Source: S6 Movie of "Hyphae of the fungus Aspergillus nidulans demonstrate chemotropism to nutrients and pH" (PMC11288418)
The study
The authors grow hyphae in a Y-shaped device where two media flow side by side without mixing, and test whether carbon sources, nitrogen sources or pH affect the direction of hyphal growth.

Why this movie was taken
It is one of the pH tests. The upper layer is medium at pH 4 (no dye); the lower layer is medium at pH 6.5 with a green-fluorescent dye, so green marks the medium, not the fungus. Spores are trapped at 5-µm channels on the left; hyphae leave these into the main channel (100 µm wide) and can grow towards the outlet on the right. Two sequences appear to follow one another: first DIC plus green (17 h), then green plus red (22 h), one frame per hour, with the clock printed in the frames. Red is histone H1-mCherry, used to follow the amount of hyphae; whether the DIC sequence shows the same strain or run is not stated. Images are tiled from adjacent fields. Scale bar 100 µm.

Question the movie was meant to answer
How are hyphae distributed between the two pH layers over time, and what do they do near the border?

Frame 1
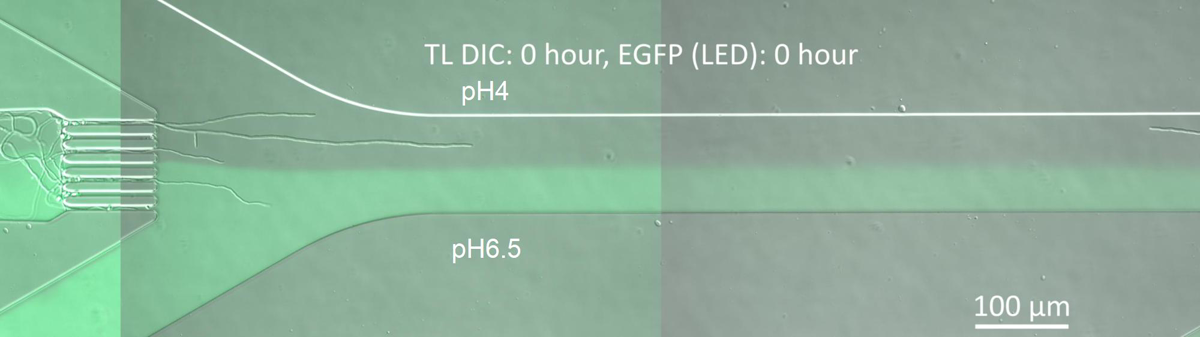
Aspergillus nidulans grows as hyphae, tubular cells that extend only at their tips. In work on this and related fungi, microtubules and actin deliver secretory vesicles to the apex, where new membrane and wall are added, so a hypha turns when the site of delivery shifts. Branches set up new tips behind the apex. Ambient pH is sensed through the Pal/PacC pathway, which adjusts gene expression; whether pH also steers the tip is what this experiment tests. Laminar flow keeps pH 4 and pH 6.5 media side by side, mixing only by diffusion. The dye marks the pH 6.5 medium, but protons and buffer diffuse at their own rates, so the pH border may not match the dye edge exactly.

Growth is already under way at clock zero. Hyphae tangle in the spore chamber, and four have emerged through the narrow channels. Two run along the pH 4 layer, the longer for roughly 330 µm; a third has its tip almost at the border; the fourth lies in pH 6.5 and bends deeper into it. Another hypha lies in pH 4 near the outlet, its origin out of view. The pH 4 side thus starts with more hyphal length, but exit channel and emergence time could explain that, so no preference can be inferred yet.

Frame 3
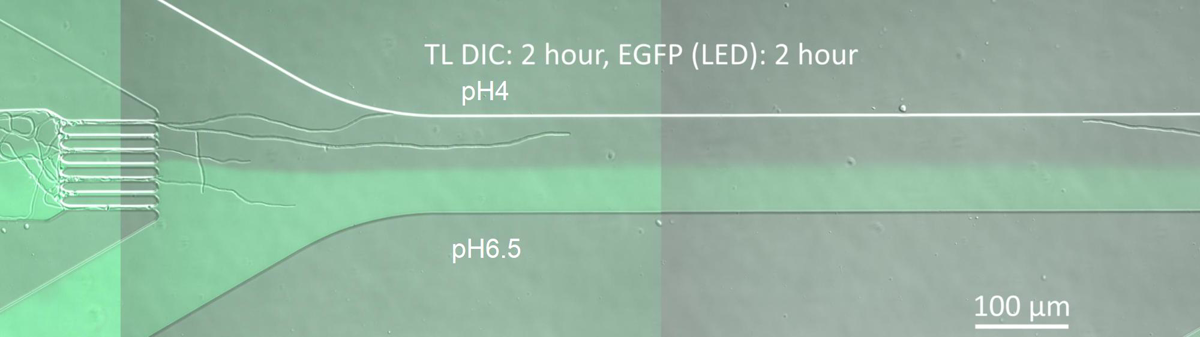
The hyphae extend at very different rates, and one branch crosses the pH border. The leading pH 4 hypha adds about 50 µm per hour, and its neighbour about 40 before it meets the wall. The border hypha and the one in pH 6.5 add only about 15. Slower growth at higher pH is one reading, but tip age and the vesicle supply from the hypha behind probably also matter.

The branch argues against a simple pH block. It started as a short side shoot on the leading hypha, grew straight toward pH 6.5, and is now about 30 µm inside, having lengthened slightly faster in the second hour. The border hypha instead runs along the dye edge, and the pH 6.5 hypha has levelled off rather than turning deeper. A small bump farther along the leader is probably a new branch.

The outlet hypha extends toward the spore channels, so flow does not force growth downstream.

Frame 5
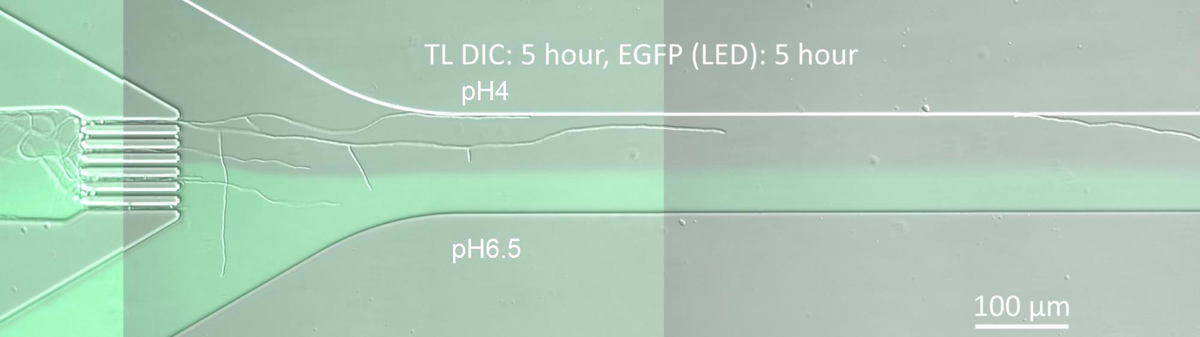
The hyphae now fill space by branching, and the new tips grow into pH 6.5. The first branch has sped up to about 30 µm per hour and lies roughly 120 µm inside. The hypha that emerged into pH 6.5 adds only about 9 µm per hour in the same medium. This weakens the earlier reading that higher pH slows extension; vesicle supply from the parent probably explains more of the difference.

The suspected bump was a branch: it crossed the border between hours 4 and 5. A third branch has started farther along the leader, and a short one on its neighbour. All point toward pH 6.5, which fits attraction, but also avoidance of neighbouring hyphae or growth into open space; four branches cannot separate these.

The leader still adds nearly 50 µm per hour in pH 4, and its neighbour continues along the wall, so contact redirected rather than stopped it. A fresh tip is also emerging beside the pH 6.5 hypha.

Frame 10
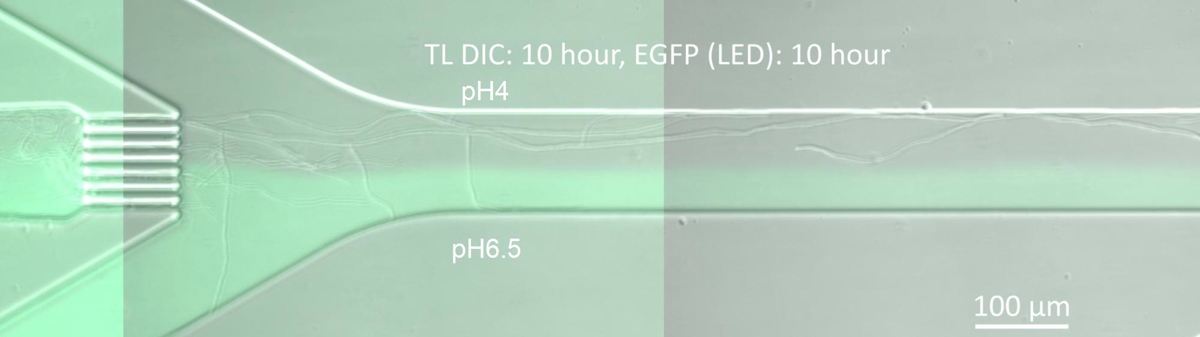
The pH 4 layer keeps the fastest tips and gathers most of the hyphae, while the branches that crossed into pH 6.5 reach the far wall and one turns along it. The leader speeds up from about 50 to 65 µm per hour, meets the pH 4 wall around hours 8 to 9 and continues along it.

The outlet hypha, nearly as fast, leaves the wall, comes almost to the dye edge, then levels off and bends back into pH 4. That weakens simple attraction to pH 6.5. It could be avoidance, but one wandering tip cannot show this.

The first branch is at the far wall by hours 6 to 7 and the next two by hour 7, so pH 6.5 did not stop them. The one nearest the outlet bends toward the outlet and lies about 70 µm along the wall by hour 9. In Neurospora, steep wall contact usually splits the tip in two [PMC6613077]; no second arm shows here, though softer focus from hour 8 could hide one. The hypha that emerged into pH 6.5 adds only about 8 µm per hour up to hour 8.

The neighbour's side branch passes the leader and crosses the dye edge around hours 9 to 10, at roughly 30 µm per hour. Another branch of the leader points to the pH 4 wall instead, so not every branch heads for pH 6.5.

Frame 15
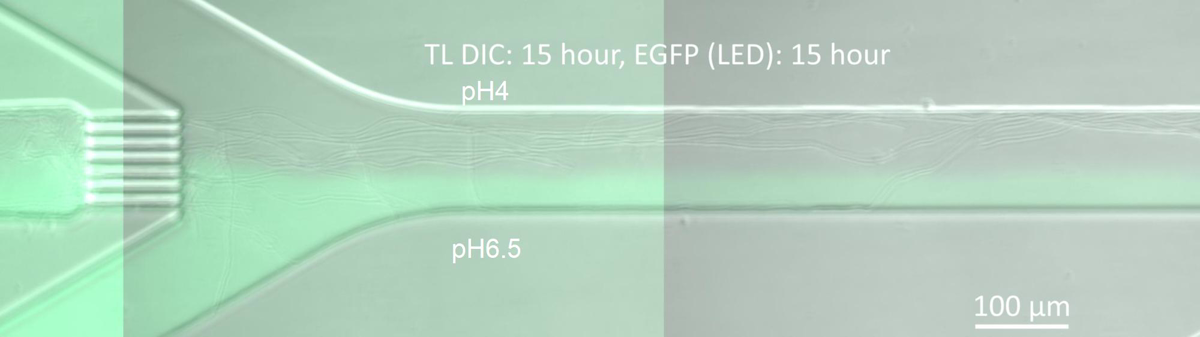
The hyphae thicken their network mainly in pH 4, yet another fast tip enters pH 6.5 freely. It leaves the bundle on the pH 4 wall, angles back toward the spore channels, crosses the dye edge around hour 13 and reaches the far wall by hour 14, at roughly 55 to 60 µm per hour on both sides. Its apex therefore keeps receiving enough wall material after crossing, further evidence against higher pH slowing extension.

The outlet hypha also adds about 55 µm per hour but stays in pH 4 until it joins the hyphae coming the other way, so the border does not dictate one response.

The branch that turned along the far wall keeps extending toward the outlet at about 45 µm per hour, so neither pH 6.5 nor wall contact halts it. The neighbour's side branch, which crossed around hours 9 to 10, continues through pH 6.5 at about 30 µm per hour. Sharper focus at hour 12 shows several slower hyphae fanning into pH 6.5 outside the channels. Defocus at hour 15 multiplies the hyphal outlines, so the apparent crowding is not growth.

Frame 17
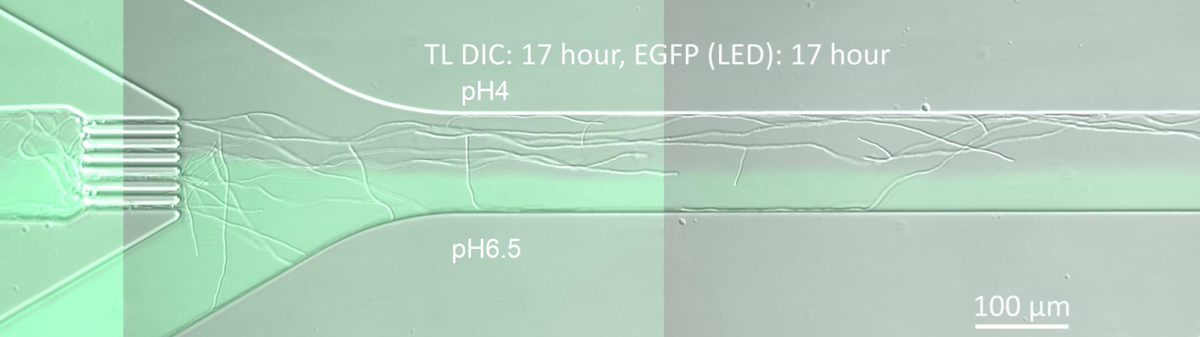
The network now sends fast tips through both media, and the fastest lie on either side of the border. The hypha that slanted across pH 6.5 has turned along the far wall and runs back toward the spore channels at about 70 µm per hour, so neither higher pH nor wall contact stops it. It now shares this wall with the earlier branch that turned the opposite way, toward the outlet; the wall thus guides tips in both directions, along and against the flow.

At the border, one hypha extends about 60 µm in the last hour along the dye edge without turning either way. Another, equally fast, leaves the pH 4 wall and nears the edge, while a side branch just crosses it. Tips fanning into pH 6.5 outside the channels add only 8 to 20 µm, so speeds differ several-fold within one medium, probably through vesicle supply.

Most hyphal length remains in pH 4, but since the early leaders began there and seeded branches, this distribution alone does not show preference.

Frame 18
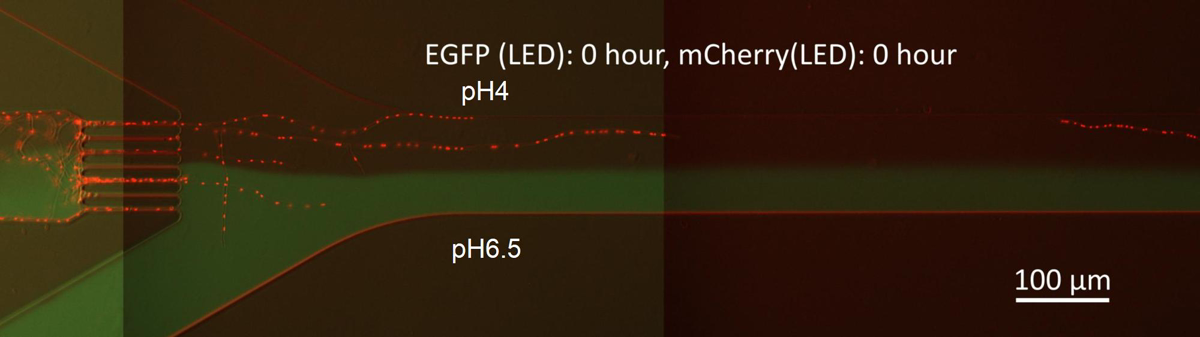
The network has not shrunk. The recording restarts at an earlier stage, now showing nuclei through histone H1-mCherry. The leader, its neighbour at the pH 4 wall, the first branch crossing the border, the slower pH 6.5 hypha and the outlet hypha all recur in place, with tips where they were at DIC hour 4, so this is almost certainly the same run imaged in another channel. If so, the DIC hyphae carried H1-mCherry too.

Each hypha holds many nuclei in a row, often about 10 to 20 µm apart. The crossing branch already contains several in pH 6.5, so nuclei have followed its tip across; in other work on this species, microtubule motors move nuclei and parasynchronous mitoses add more. The channel feeding the pH 6.5 side is packed with nuclei, probably from several hyphae, which fits the later fan of tips there.

Most nuclei outside the channels lie in pH 4, matching hyphal length. Nuclear spacing varies, so the signal is only an approximate measure of hyphal amount.

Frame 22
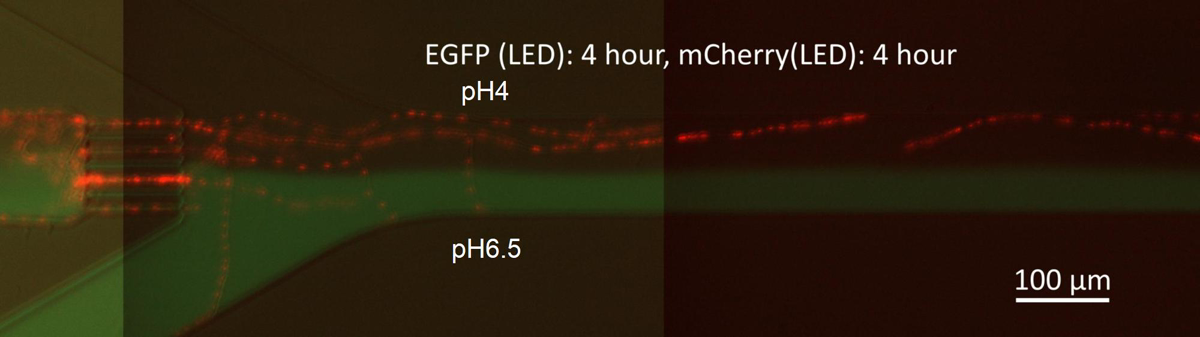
The nuclei advance behind the growing tips in both media, so the branches fill pH 6.5 with nucleated hyphae. In the first branch, the foremost nucleus trails the apex by roughly 14 to 20 µm as the tip grows about 30 µm per hour. The nuclei beyond the dye edge rise from about six to nine or ten in the first hour, probably through both movement from the parent and mitosis; hourly frames cannot separate these. All three early branches are at or close to the far wall by hour 3, as at DIC hour 7, supporting the same-run reading.

In pH 4, the leader adds about 55 µm per hour and the outlet hypha about 45, closing to within 50 µm of each other. From the lowest channel, a slower hypha enters pH 6.5, its nuclei advancing only about 6 µm per hour. Defocus at hour 4 broadens the H1-mCherry signal, so the swollen, brighter channel does not show nuclear gain.

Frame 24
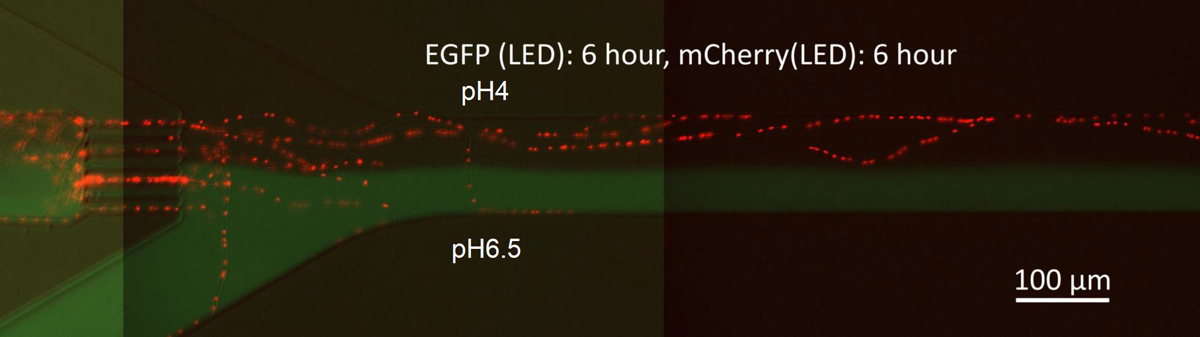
Branches that reached the pH 6.5 wall are turning along it rather than stopping, and they do not share a direction. The nuclei of the branch nearest the outlet now run about 110 µm along that wall toward the outlet, advancing roughly 50 µm per hour, about as fast as tips in pH 4. Nuclei are denser there than in the crossing segment behind, so they probably migrated forward with the tip and perhaps divided. A few nuclei on the sloping wall show the first and second branches continuing the other way, toward the pH 6.5 inlet. The wall therefore redirects tips without a common response to flow or pH; each probably keeps the side toward which it was already leaning.

In pH 4, the leader follows the wall at about 65 µm per hour and passes the outlet hypha. That hypha comes within about 10 µm of the dye edge, then bends back, repeating the DIC path and strengthening the same-run reading. It is therefore not independent evidence of avoidance, and other tips still cross freely.

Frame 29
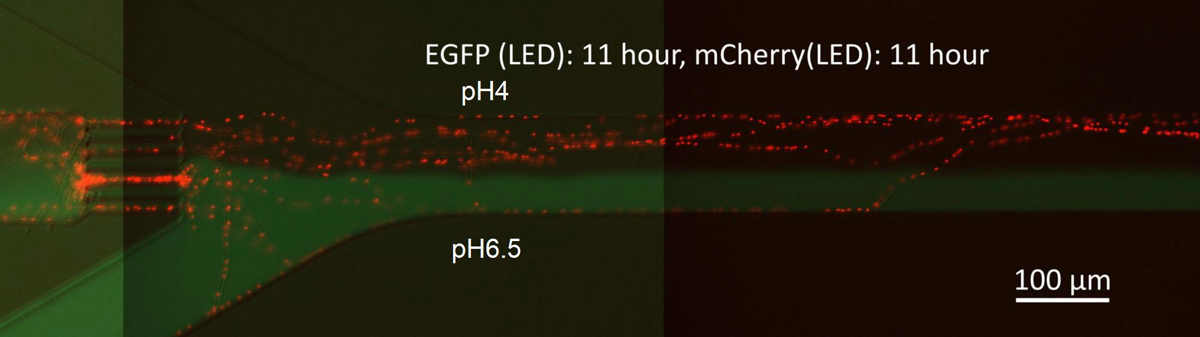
The hyphae now colonise the pH 6.5 wall from several directions while still thickening the pH 4 network. The branch that turned along this wall carries its nuclei toward the outlet at roughly 45 µm per hour through hour 10. On the sloping wall the second branch's nuclei advance the other way, toward the inlet, at roughly 25 to 40 µm per hour, and close on the first branch by hours 9 to 10. From the pH 4 bundle near the outlet, another hypha angles back, crosses the dye edge between hours 9 and 10, and by hour 11 runs along the same wall toward the spore channels, its foremost nuclei advancing about 55 to 70 µm per hour. It repeats the DIC crossing about four hours earlier on this clock, so it is not a second independent one.

Just outside the channels, nuclei spread more slowly in several lines through pH 6.5, one reaching the sloping wall around hours 10 to 11. H1-mCherry also accumulates in pH 4, visible in the sharper hours 8 to 10, as nucleated hyphae advance beside the dye edge. Crossing into pH 6.5 is thus still permitted, while growth continues in pH 4; defocus at hour 11 exaggerates crowding.

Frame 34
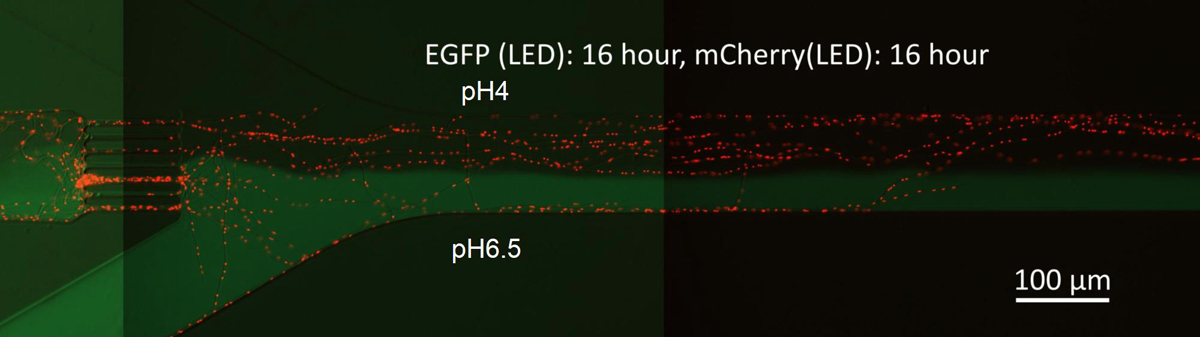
The hyphae keep both options at the border, following it or crossing it, while most nuclei remain in pH 4. The border hypha advances its nuclei along the dye edge at about 60 µm per hour between hours 12 and 14, then stays in pH 4. A side branch upstream of the earlier slanted crossing carries nuclei through pH 6.5 and reaches the far wall around hour 15. Both continue events begun in DIC, now seen further on.

From hour 13, nuclei rise off the far wall where the slanted hypha landed, and a row then extends toward the outlet within pH 6.5, about 75 µm beyond that hypha by hour 16. Its arc and steady advance suggest that the outlet-bound wall branch left the wall there and kept growing, perhaps deflected by the hypha in its way; a new branch of the slanted hypha is less likely but not excluded.

Outside the channels, the slower fan fills in, and nuclei line more of the sloping wall. A previously empty channel on the pH 6.5 side holds nuclei near its exit from hour 14; they move inward while the chamber end stays empty, so a hypha is growing back toward the chamber. Continued supply from established pH 4 hyphae could explain the imbalance without pH-guided growth.

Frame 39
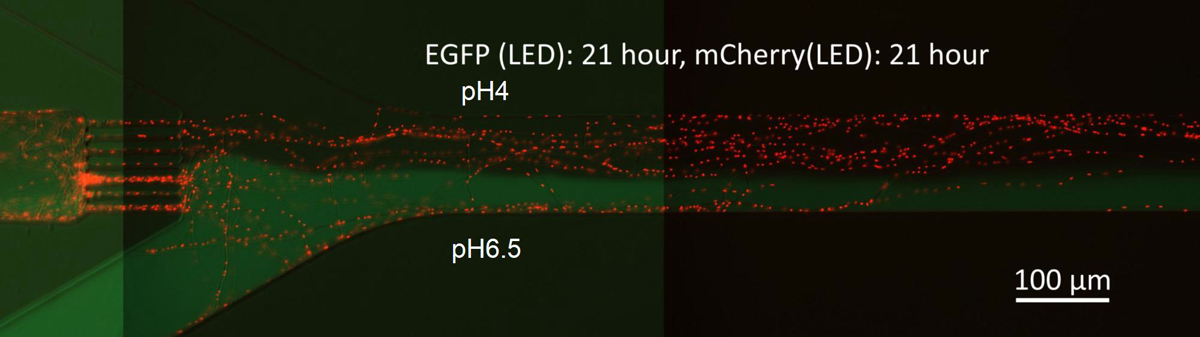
The hyphae now grow in every available direction, including back into the spore chamber, while their nuclei remain most numerous in pH 4. On the pH 4 side, a nearly empty channel fills from the main-channel end: nuclei gather outside its exit at hour 17, run most of its length by hour 18 and enter the chamber by hour 19, advancing about 85 µm per hour. The chamber contains dye, so this hypha probably left pH 4 for higher pH. The channel on the pH 6.5 side that began filling earlier and one near the border also fill from their exits, more slowly, so re-entry does not depend on one medium.

In pH 6.5, the hypha that left the far wall carries nuclei outlet-ward at about 35 µm per hour, drifting toward the border without clearly leaving. A separate row appears on the far wall near the outlet, probably a hypha returning from out of view. By hour 21, another row points into the pH 6.5 inlet, against the flow.

More nuclei also bridge the layers midway along the channel. Tips thus cross, follow and approach the border with no consistent turn; early emergence and branching could sustain the pH 4 majority, although a weak bias cannot be excluded from one run.

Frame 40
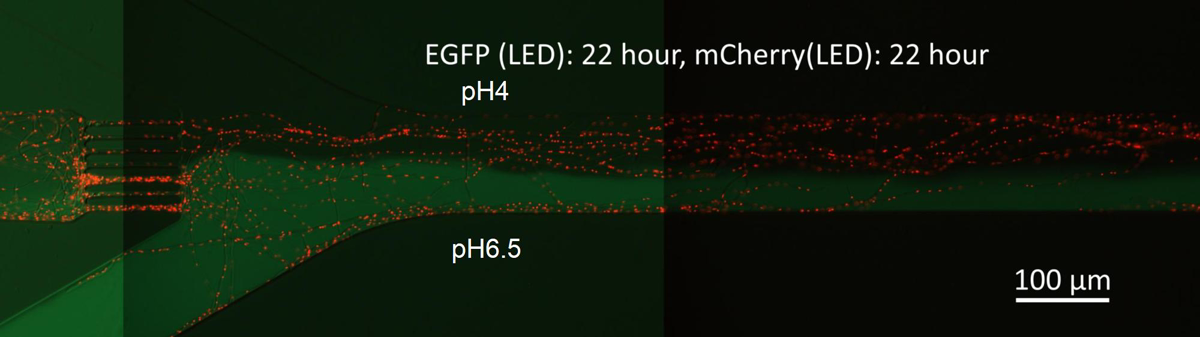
The hyphae show their clearest fast growth in pH 6.5 this hour, well away from the border. The hypha heading up the pH 6.5 inlet meets its wall and turns along it, against the flow, and its foremost nucleus advances about 80 µm in one hour. Its thin tip reaches roughly 17 µm beyond that nucleus, a gap like that in the first branch, so nuclei keep pace even at this speed. Incoming fresh medium makes a pH close to 6.5 likely here, further evidence that this pH does not slow extension. Open space and good vesicle supply probably help, and fresh nutrients might too.

Sharper focus separates nuclei in the packed channels and spore chamber, so the apparent gain there is mostly optical. In the main channel and its widened entrance, roughly three-fifths of the resolvable nuclei still lie in pH 4, but just outside the spore channels those in pH 6.5 now outnumber them. Hyphae cross, follow and leave the border without a shared response. This run shows unequal occupancy that has become less unequal, which early emergence and branching could explain, not demonstrable pH-guided turning.

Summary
*Aspergillus nidulans* fills the device by tip extension and branching, with strings of nuclei following each tip. The DIC sequence (0–17 h) and the H1-mCherry sequence (restarting at DIC hour 4) almost certainly show the same run. At DIC 0 h, most emerged hyphal length lies in pH 4. The leader there extends about 50 to 65 µm per hour and seeds branches that cross into pH 6.5 from hours 1–2 and reach the far wall by about hours 6–7. One turns along that wall toward the outlet by DIC hour 8; H1-mCherry nuclei show the other two turning toward the inlet. A hypha from the pH 4 bundle crosses at H1-mCherry hours 9–10 and runs along the wall toward the spore channels. Another follows the dye edge at hours 12–14. Hyphae re-enter three channels from their exits, reaching the spore chamber by hour 19, and by hour 22 one runs up the pH 6.5 inlet at about 80 µm per hour. Nuclei become numerous in both layers but remain most abundant in pH 4.

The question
The movie answers this partly. Distribution is clear: hyphae are unequal from DIC 0 h, but less so later. The pH 6.5 share of resolvable nuclei in the main channel and its entrance rises from about a quarter at H1-mCherry hour 10 to nearly two-fifths at hour 22. Near the border, hyphae show no shared response. Branches cross it (DIC 2–5 h and 9–10 h; H1-mCherry 9–11 h), one follows it (H1-mCherry 12–14 h), and the outlet hypha approaches and bends back (DIC 10 h). Fast growth in both media argues against pH 6.5 as a barrier or brake. Whether pH biases direction is not settled, because early emergence and branching in pH 4 could produce the imbalance, and this is probably one run without swapped media. In the study's pH 6.5/pH 8 movie the upper layer also fills first, there with pH 6.5, so swapped layers would be needed to separate pH from position.

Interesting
1. The foremost nucleus trails the apex by roughly 14–20 µm at 30 µm per hour and about 17–23 µm at 80. Nuclear transport may scale with tip speed. Confidence is moderate, from two hyphae at hourly intervals. Minute-scale imaging of nuclei and tips, with and without dynein or microtubule disruption, would test it.

2. Extension differs several-fold within pH 6.5, from about 8 to 80 µm per hour. The difference is clear; vesicle supply from the parent hypha is only my guess at the cause, and crowding or nutrients could contribute. Imaging labelled vesicles at fast and slow tips, and severing parents by laser, would test it.

3. The dye edge becomes uneven beside the dense pH 4 network: its scatter along the straight channel roughly doubles, from about 2 µm at H1-mCherry hour 0 to 5 µm at hour 22. Hyphae may obstruct flow and reshape their own chemical border. Confidence is low to moderate, since focus or flow drift could contribute. Tracer beads and a pH-sensitive dye, compared with an empty device, would test it.

